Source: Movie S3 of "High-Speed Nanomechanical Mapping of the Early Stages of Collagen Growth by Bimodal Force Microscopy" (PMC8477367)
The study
The authors built a high-speed bimodal atomic force microscope (AFM) that records topography, elastic modulus and loss tangent together, and used it on purified bovine type I collagen (3 µg/mL, no cells) in phosphate-buffered saline with 300 mM KCl, pH 7.4, 22 °C, on freshly cleaved mica.

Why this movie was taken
To follow individual collagen structures on the mica over time. It has one panel, labelled height; colour is surface height, not fluorescence. On the printed 0 to 6 nm scale, white to blue is low, black is intermediate, and brown to pale tan is high. Bare mica is the low reference; collagen stands above it. The tip scans line by line, at about 0.2 frames per second (about 5 s per frame). The printed clock runs from 0 to 512 s. Scale bar 200 nm.

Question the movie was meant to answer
How do individual collagen structures on mica behave over time, in length, width, position and contact with one another?

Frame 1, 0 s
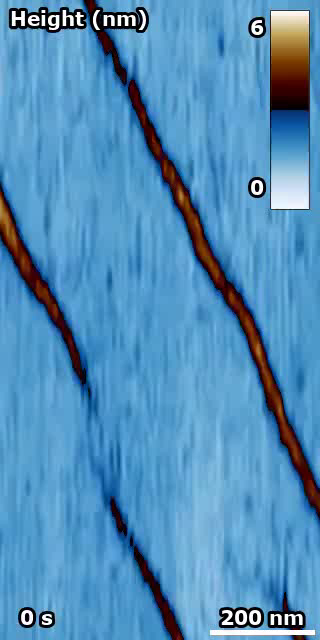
Type I collagen molecules, stiff triple helices about 300 nm long and 1.5 nm thick, are assembling on mica without cells. In tissue, cells release procollagen, and trimming its propeptides allows staggered side-by-side packing into fibrils. Purified collagen can self-assemble through electrostatic and hydrophobic contacts. In other work on mica, potassium ions promote ordered, aligned assembly, probably by tuning how collagen binds the charged lattice. The experiment asks whether these structures lengthen, thicken, move or merge as collagen binds, leaves or rearranges.

Assembly is already under way. One strand crosses the field for about 1 µm, several times a molecule's length, so it must contain many molecules joined with overlap. It rises only some 2–3 nm above the mica, suggesting a microfibril-like precursor one or a few molecules thick; its apparent width is inflated by the tip. Its crest already undulates faintly about every 55 nm by the printed bar, close to the 67 nm stagger known from collagen fibrils if that bar reads somewhat short, so its molecules are probably already packed in staggered register. A neighbouring, nearly parallel strand tapers to a gap of roughly 200 nm, beyond which a thinner segment continues along the same line. Faint, low material in the gap may be a sparse or mobile bridge, or the two may be separate ends about to meet. Another strand just enters at the lower right. Shared orientation suggests guidance by the mica; a single frame cannot show growth.

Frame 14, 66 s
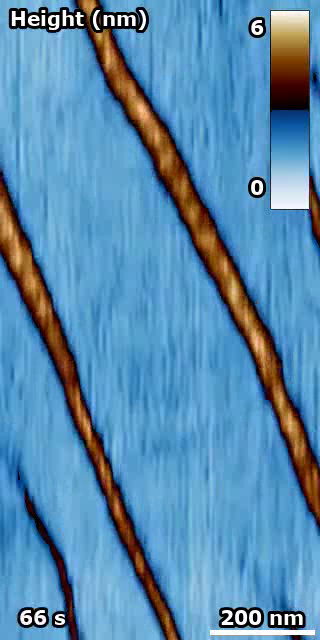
The collagen is joining end to end and thickening at the same time. The gap first widened to over 300 nm as the lower segment lost its end, showing that end attachment is reversible, then closed within one scan, between 10 and 15 s. The first bridge stood only about 1.5 nm above mica, so it was probably one molecule thick. One molecule may not have spanned it alone: judged by the collagen's own 67 nm repeat, the printed bar reads about a fifth short, putting the gap nearer 400 nm. Two overlapping molecules, or one joining faint material already lying there, would fit.

The bridge then thickened to about 3 nm by 66 s, and its bend straightened by about 56 s, so the strand was not firmly fixed to the mica; further packing probably stiffened it. The long strand also became wider and taller, to roughly 3–3.5 nm, most clearly after 30 s, presumably by lateral addition from solution. Its crest keeps the same regular spacing, so added molecules probably pack in the existing stagger, and the repaired strand begins to show it too after about 30 s. A newcomer at lower left is still narrow, which argues against a blunted tip. Its end advanced nearly 200 nm between 56 and 66 s, with faint material ahead of it. The lower-right end did not grow; it retreated to the field edge.

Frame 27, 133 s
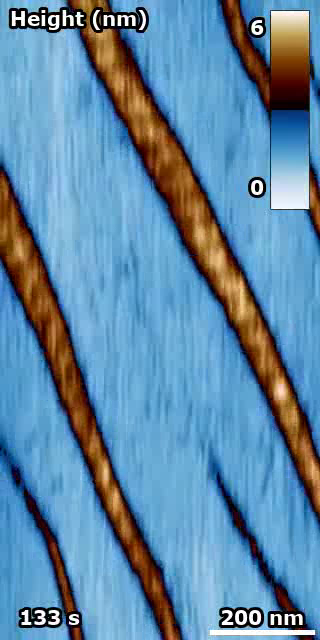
The established microfibrils are now growing mainly sideways, while new ones start on bare mica. The long strand's upper stretch widens by roughly 40–50%, yet its crest stays at 3–4 nm, so molecules probably pack along its flanks into a flat ribbon. In other work, collagen on mica also forms flat, ribbon-like assemblies. The repaired strand broadens too, including its thinner lower segment, so the join has held. No neighbour merges with either, which favours addition from solution or of units moving too fast to resolve.

The crest ridges of both strands recur at the same places over many scans, about 56 nm apart by the printed bar. They are therefore collagen structure, most likely the D-band, and the repaired strand now carries it like its neighbour.

At lower right, collagen regrows inward by trial and error: a faint stretch about 100 nm long appears at 71 s and recedes, then low material advances from 102 s and by 133 s forms a thin strand, still low. About 350 nm is now visible, near one molecule's length, suggesting loosely held molecules are captured before others stabilise them. Another strand emerges at upper right by 102 s and thickens. The lower-left end mostly stalls, then reaches the field edge by 122 s, still thin.

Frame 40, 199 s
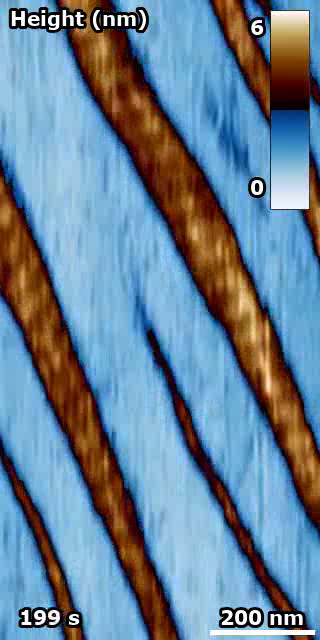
The widening of the two established strands spreads lengthwise, which refines the picture of sideways growth: added molecules probably extend along an existing flank like a new microfibril growing on a template. In the repaired strand, the broad upper stretch advances down the narrower lower segment, which is broad over most of its length by 199 s; its crest keeps much the same height, so collagen is still added beside it rather than on top. The long strand broadens by about half in its middle, with a step on its flank that may mark the end of an added layer.

The lower-right strand first sends out a faint bridge at 138–143 s, roughly 300 nm long, to the long strand's flank, but it is largely lost by 153 s. Probably one or very few molecules bound too weakly off the common axis. By 179 s a low extension follows that axis instead; it partly retreats, then firms up, for a net advance of about 330 nm. Aligned molecules are probably retained preferentially by the mica. The lower-left and upper-right strands also thicken.

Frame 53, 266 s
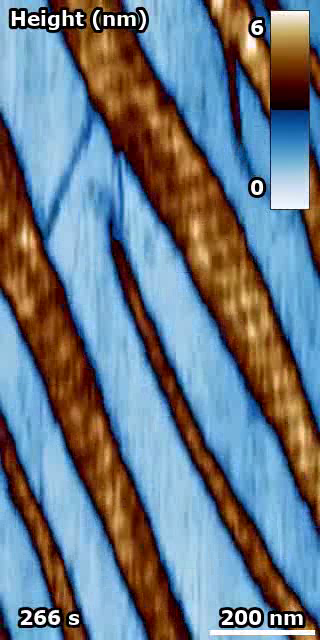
The collagen is still widening its ribbons, and its free ends now start to touch neighbours. The long strand broadens unevenly: its upper stretch gains up to nearly half its width, most of the rest 10–30%, and its lower end almost nothing, while its crest stays at 3–4 nm. Growth therefore runs at different rates along one ribbon, and a step on its flank at 266 s is consistent with a newly added layer ending there.

The middle strand's end behaves like a reversible docking site. A low extension runs ahead by 220 s and shrinks back by 245 s, and even the firmer end loses about 120 nm between 225 and 245 s. It is regained within one scan, by 250 s; such a jump suits docking of a whole molecule more than gradual growth. By 261–266 s faint threads link the end to the long strand.

A thread about 1 nm high starts from the repaired strand's flank at 230 s, swings across roughly 250 nm of mica and joins the two established strands by 250 s. Its size suits one or a few molecules. It persists off-axis to 266 s, so anchoring at both ends may substitute for alignment.

At upper right, diffuse material condenses into a thin strand, now joined to its neighbour as a fork.

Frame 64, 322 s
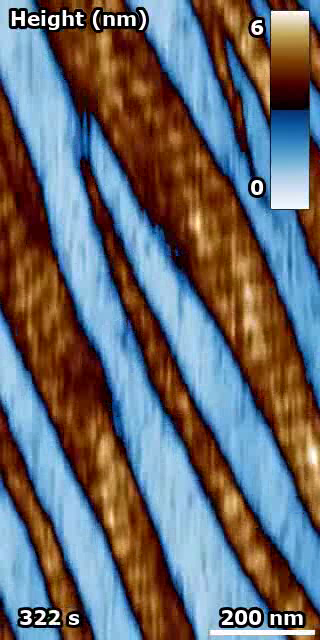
The collagen now loses its off-axis link while its aligned structures keep growing. The thread between the two established strands bends by 276 s, breaks into faint remnants and is gone by 312 s, so my idea that anchoring both ends can substitute for alignment looks weak here; too few contacts, or tugging by the scanning tip, could explain the loss.

The middle strand's free end advances about 130 nm, but in slips and gains: it falls back at 296 s and recovers by 302 s, along the low threads reaching the long strand's flank. Those threads probably hold molecules in place for others to pack onto. At 312 s a thin connection almost completes the contact, but by 317 s it has loosened, and at 322 s it is again low and split, so it is a tether rather than a merger. The middle strand also thickens behind its end, by roughly half.

Both established strands broaden by about 10–30%, depending on place. A step appears on the repaired strand's flank by 296 s and then barely moves, suggesting stalled extension of an added layer. The newly added flanks are lower than the older crests, consistent with packing directly on mica. A ragged edge on the long strand at 322 s may be collagen still settling.

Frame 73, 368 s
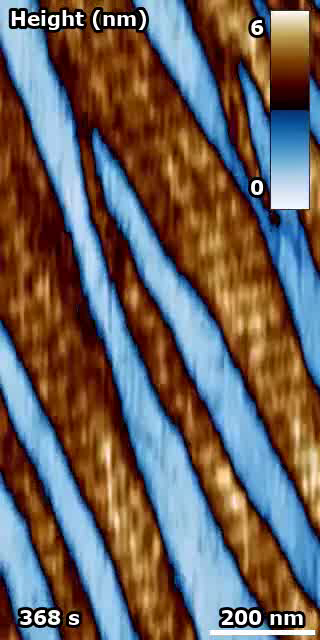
The collagen now turns a tether into a firm join. The middle strand's tip is still linked to the long strand only by low, split material at 327 s. A ridge connects them from 332 s, though narrow slits keep reopening in it until about 353 s and briefly at 363 s; by 358–368 s the contact is continuous but for that, at about 2.2 nm, still below the ribbon crests. Molecules probably packed onto the tethers until enough contacts held, although the scanning tip cannot resolve a very narrow remaining cleft.

Behind that join the middle strand broadens unevenly, and by 353–358 s its wide part reaches closer to the fork, consistent with layers extending along a template. The repaired strand adds up to about 35 nm on the flank facing it. The flank's earlier step has smoothed out, so that layer's extension had paused rather than stopped. Their gap shrinks locally from about 80–90 to 45–50 nm without merging, so growth still looks fed from solution.

At upper right, the thin branch also lengthens toward the long strand's opposite flank, with only low material near its end.

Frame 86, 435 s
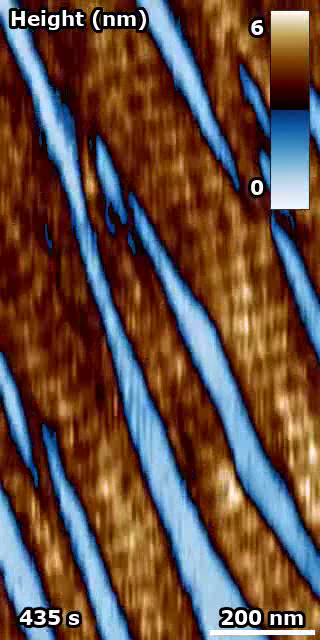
The collagen ribbons are now joining side by side, closing off stretches of bare mica as the gaps narrow. Between the repaired and lower-left strands, low material roughly 200 nm long crosses at a shallow angle by 389 s, reaches nearly strand height by 399 s and then broadens. One or a few molecules probably caught both flanks, and others packed onto them. Unlike the lost off-axis link, this bridge spans a narrow gap nearly along the shared axis, so it could make more contacts.

The middle and long strands repeat this sequence beyond their tip join: low patches at 414–424 s become an almost complete bridge by 435 s, leaving a pocket of mica. At upper right the thin branch joins the long strand's opposite flank by about 389 s. My picture of growth without merging therefore needs revising: flank growth, probably fed from solution, brings neighbours close enough to bridge.

The middle strand is also about 40% broader in places. Crests remain near 4 nm, so collagen still mainly covers mica rather than stacking. Very narrow clefts could remain unresolved by the tip.

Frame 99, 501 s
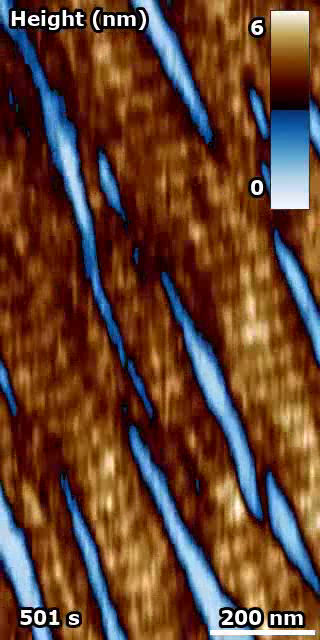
The collagen is sealing its remaining mica gaps into isolated pockets, as cross-links form and the flanks on either side zip together. Two new joins appear. Low material spans the gap between the middle and long strands by 455 s, is almost closed by 471 s, and stands near strand height from 481 s. The repaired and middle strands follow the same course, from a low shelf at 455 s to a join by 481 s. Both joins run at a shallow angle to the common axis and persist, supporting the idea that near-aligned molecules catch both flanks and are then packed over.

Joining is still reversible at first. The earlier middle–long bridge, almost complete at 435 s, opens again into a narrow channel at 455–465 s, then recloses from 471 s and fills in. A new bridge probably stays weakly held until more molecules pack onto it.

Gaps also close from their ends. Collagen at the upper-right wedge advances about 90 nm, and the middle–long and lower-left joins lengthen by 100–170 nm overall. Molecules in a wedge can probably touch two flanks at once, so they are retained better, although the tip may also overstate closure of very narrow clefts. Crests hold their height, so the assembly is approaching a continuous aligned layer rather than stacking.

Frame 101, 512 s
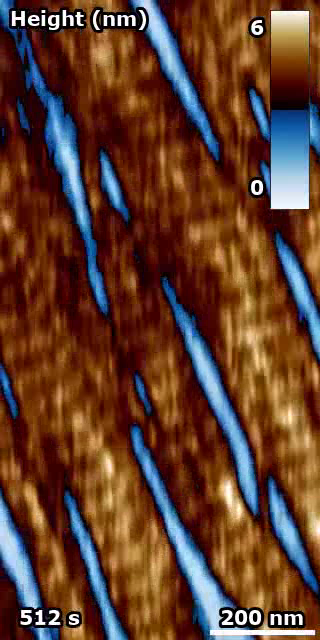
The collagen closes another seam, probably by capturing molecules between the facing flanks of the repaired and middle strands. A narrow channel about 130 nm long fills within one scan by 506 s and stays filled at 512 s, leaving a mica pocket about 75 nm long. The stretch is shorter than one molecule and the channel was only some 15–20 nm wide, so one or a few aligned molecules could have filled it. The seam is lower than the crests, as expected for thin new packing, though the tip may hide a cleft. Farther along that gap, low material now splits the mica strip without sealing it.

The zipping is not strictly one-way: the upper-right wedge gives back roughly 30 nm, so end-bound molecules are probably still held loosely. The lower-left join gains about 30 nm. Crests stay near 4 nm. Over the movie, separate microfibrils have lengthened, widened and joined into an almost continuous, aligned collagen layer with elongated gaps.

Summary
Type I collagen molecules, about 300 nm long, assembled without cells by binding one another and the mica, whose lattice probably set their shared direction. At 0 s there were a few microfibril-like strands 2–3 nm high, one with a broken line. Molecules probably docked across that gap, closing it between 10 and 15 s, and further packing straightened the bridge by 56 s. A regular crest repeat, most likely the D-band, marked the long strand from the start and the repaired one after about 30 s. By 133 s the established strands were mainly widening while their crests stayed at 3–4 nm, so collagen was covering mica rather than stacking. New strands appeared and lengthened through tentative, reversible extensions. An off-axis thread joined two strands at 250 s but was gone by 312 s, whereas the middle strand's tethers to the long strand became a join by 358–368 s. From about 390 s, widening brought neighbours close enough for near-aligned bridges to form and broaden, though one reopened at 455–465 s before sealing. Collagen covered about 6% of the field at 0 s and 85% at 512 s, an almost continuous aligned layer with bare mica left in elongated gaps.

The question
The movie answers this partly. It shows clearly that structures lengthen intermittently, with end retreats (the gap at 0–10 s; the middle strand at 225–245 s), and that established strands widen severalfold while keeping their positions and shared direction (0, 133 and 322 s). Contacts begin as low threads, and may be lost (256–312 s) or become joins (322–368 s); side-by-side joining dominates later (435–512 s). It does not show how molecules arrive: at 5 s per frame, solution supply and fast surface diffusion look alike. Strands run out of the field, so full lengths are unknown, and tip broadening inflates widths and may hide narrow clefts. Lengths here follow the printed bar, which probably reads 20–30% short judging by the collagen repeat and the paper's wider view of the same strands.

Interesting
1. In this field, aligned contacts outlast oblique ones. Alignment may give molecules more contacts with mica and collagen. It is not a rule: only two oblique links were clearly lost, the tip may have pulled them off, and in the wider view of the same sample an oblique strand persists almost throughout and thickens. Thickness and anchoring may matter as much as angle. Measure link lifetimes against angle and height, varying tip force, scan direction and potassium.

2. Crests stop rising at 3–4 nm while flanks spread. Mica may bind new molecules better than collagen's upper surface does. I am confident of the height plateau, less so of its cause. Test less adhesive substrates, higher collagen concentrations and longer recordings.

3. Staggered order comes early. Ridges recur every 56 nm by the printed bar, matching the 67 nm D-band if that bar is short; they stay in place across scans as ribbons widen, and the wider view's loss-tangent map shows bands running across the same ribbons. An existing strand may therefore set the register of molecules added to its flank. I am confident of the repeat, less so of templating. Whether neighbours' bands are in step before they join, or shift afterwards, is unclear; compare band phase across each seam over time in the loss-tangent map.

